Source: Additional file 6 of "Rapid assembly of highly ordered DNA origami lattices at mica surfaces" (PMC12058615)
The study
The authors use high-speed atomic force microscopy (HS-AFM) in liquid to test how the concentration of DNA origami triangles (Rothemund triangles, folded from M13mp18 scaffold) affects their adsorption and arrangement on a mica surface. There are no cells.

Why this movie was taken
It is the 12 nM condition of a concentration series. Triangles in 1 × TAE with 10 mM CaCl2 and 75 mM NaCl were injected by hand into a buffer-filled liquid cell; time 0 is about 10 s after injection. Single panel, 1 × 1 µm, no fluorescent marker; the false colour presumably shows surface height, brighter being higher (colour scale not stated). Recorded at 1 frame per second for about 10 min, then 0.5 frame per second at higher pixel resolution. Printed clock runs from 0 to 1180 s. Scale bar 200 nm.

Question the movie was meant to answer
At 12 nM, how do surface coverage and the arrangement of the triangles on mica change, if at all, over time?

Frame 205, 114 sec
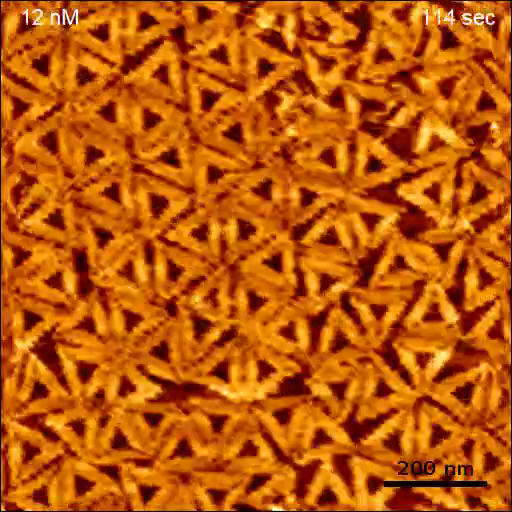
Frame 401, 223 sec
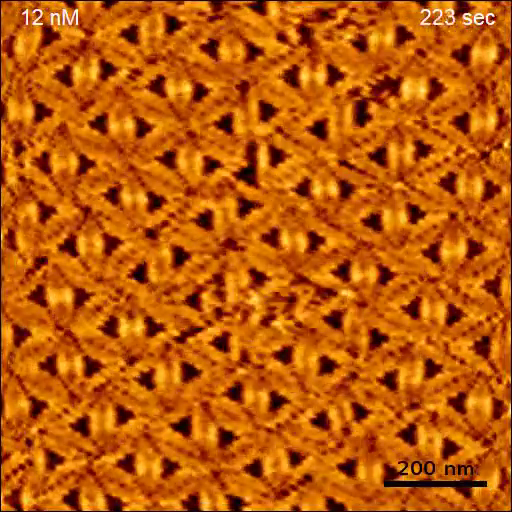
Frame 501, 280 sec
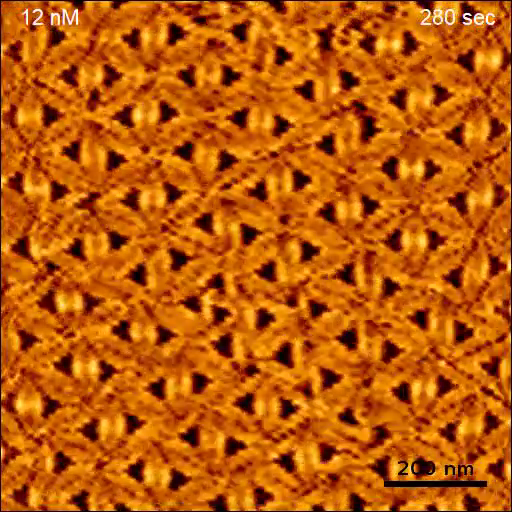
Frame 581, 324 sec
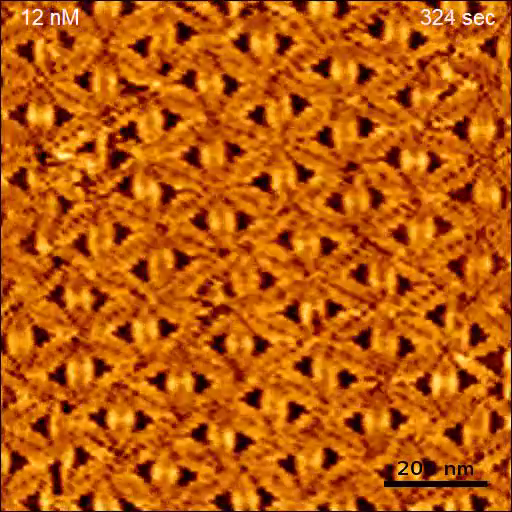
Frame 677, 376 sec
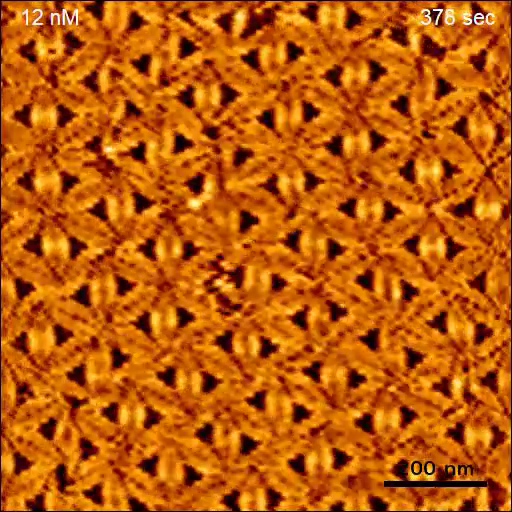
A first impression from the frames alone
The lattice settles with one set of shared triangle sides across the probable fast-scan axis and never re-chooses. Seen: the lattice forming at 75-99 s already has many triangles pointing sideways. By about 180 s nearly all do, and this holds to 1180 s through many losses and slips. Companion recordings at 4-10 nM end in the same orientation to within a few degrees. Known: unscanned triangle lattices on mica are polycrystalline. Inference: a fixed external axis selects the direction, either the raster of the tip or mica mounted the same way each time. If it is the tip, HS-AFM helps make the order it records.

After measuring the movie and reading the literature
DNA triangles share one direction before packing
In 5 of 5 recordings the packed DNA triangles end with one side close to upright in the image, and a weaker bias to the same direction is already present while the surface is still sparse, so something outside the lattice seems to set its angle, though whether this is the mica crystal or the scanning tip was not tested.

The observation stands: in 5 of 5 movies the packed lattice ends close to 'one side vertical' (1.8, 2.0, 2.0, 6.7 and 0.8 degrees at 4, 6, 8, 10 and 12 nM; alignment 0.90-0.96), and no movie swaps axis. Rotating the frames moved the measured angle by the imposed amount and random synthetic triangles gave 0.04, so the measurement does not favour vertical sides. The direction is not perfectly fixed: the 8 and 10 nM lattices drift by nearly 10 degrees while settling.

The first reader placed the choice at lattice formation. It starts earlier. In the first frames with at least six triangles, 41 of 63 lie within 10 degrees of the axis where 21 are expected, with an excess in all five movies although each alone is small. Detections without a near neighbour show it too, 30 of 43. Packing therefore appears to sharpen an existing bias.

The cause is not shown. The decisive tests, rotating the scan and the mica separately and imaging the mica lattice, cannot be run here. I could ask whether triangles are aligned when first seen. A loose test said yes (0.47 against 0.50 for residents), but it counted triangles that had only flickered. The strict version left 21 arrivals, 11 within 10 degrees, p about 0.07, and only 9 that could be followed. Gradual combing by the tip is thus not excluded.

Other evidence leans away from the tip. All five 4 x 4 um overviews, far larger than the movie field, show similarly oriented FFTs. The authors' lattices grown without continuous scanning (Fig. S4) are also coherently oriented, yet by eye their triangles point up and down, about 30 degrees away. So a common direction does not require continuous scanning. The authors draw a similar conclusion about order, not direction. Sparse triangles at 2 nM (Fig. S1) look mixed.

My best reading, at about 50%, is a bias from the mica crystal, with mica held at one angle in these five runs. That mounting is my inference. Tip turning, gradual or in one pass, keeps about a third.

The shared orientation is visible in Figs 1 and 3 but I found no comment on it. The nearest opened paper says the mica lattice does not seem important for these lattices; amyloid fibrils do follow mica axes, with the lattice imaged directly. If mica is the cause, this is a new case of a known kind.

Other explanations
(a) Cumulative combing by the raster: about 18%. For: fixed scan axis; R6 rises with time, though coverage rises too; strict arrivals 0.36 (n=21) are below the 0.50 of long-resident detections (n=6632), a difference too uncertain to read. Against: bias in first images; a looser arrival test gave 0.47 (134 of 216 within 10 deg) but admits residents that merely flickered in detection; overviews and Fig. S4.
(b) Turning by the tip within one pass: about 15%. For: no triangle is seen before a tip crosses it; sparse Fig. S3 triangles also lie mostly sideways. Against: Fig. S4, with horizontal streaks, shows the other orientation; its scan angle and force are not stated.
(c) Injection flow or another fixed chamber direction: about 8%; no direct test; persistence over 20 min after a brief manual injection makes it unlikely.
(d) Imaging or measurement bias: about 4%. Against: rotation and synthetic controls. Slight shear may explain the slow few-degree shifts.
(e) Chance in five runs: about 5%; arc coincidence about 5e-4, but runs may not be independent.

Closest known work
Nearest opened: PMC8252642, Scaling Up DNA Origami Lattice Assembly (passages): DNA origami lattice on mica, polycrystalline with domains of several hundred nm, and the statement that the mica lattice does not seem important. Left as new: one direction shared by five runs and already biased when sparse, in tension with that statement but not proof against it.
PMC12058615 (source, opened): same data; tests the tip's effect on amount of order, not direction.
PMC11476711, amyloid beta 25-35 fibrils (opened by passages): fibrils follow three mica directions, and the mica lattice was imaged. Same kind of effect if the mica reading is right; different molecule, and direct lattice evidence that is missing here.
PMC9853508, Dynamics of DNA Origami Lattices (opened by passages): review; polycrystalline lattices, no shared direction in passages read.
PMC7496922 (abstract only): HS-AFM tip disrupts biotin-streptavidin binding, not orientation. PMC3045926 (abstract only): raster can direct particle motion.

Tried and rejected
FFT peak angles: overlapping rings on a 1 um field, not usable for angles; replaced by templates. First arrival test (216 'new' triangles, R6 0.47) suggested no effect of tip exposure; the stricter test left 21 arrivals, R6 0.36, p~0.07, so I withdraw 'aligned on first landing' and 'combing rejected'. Strict isolated-triangle counts returned no cases because low-score matches counted as neighbours, so isolation rests on a check alone. Detector bias: rejected. Fig. 3, S1, S3 and S4 orientations are by eye; those images could not be measured.

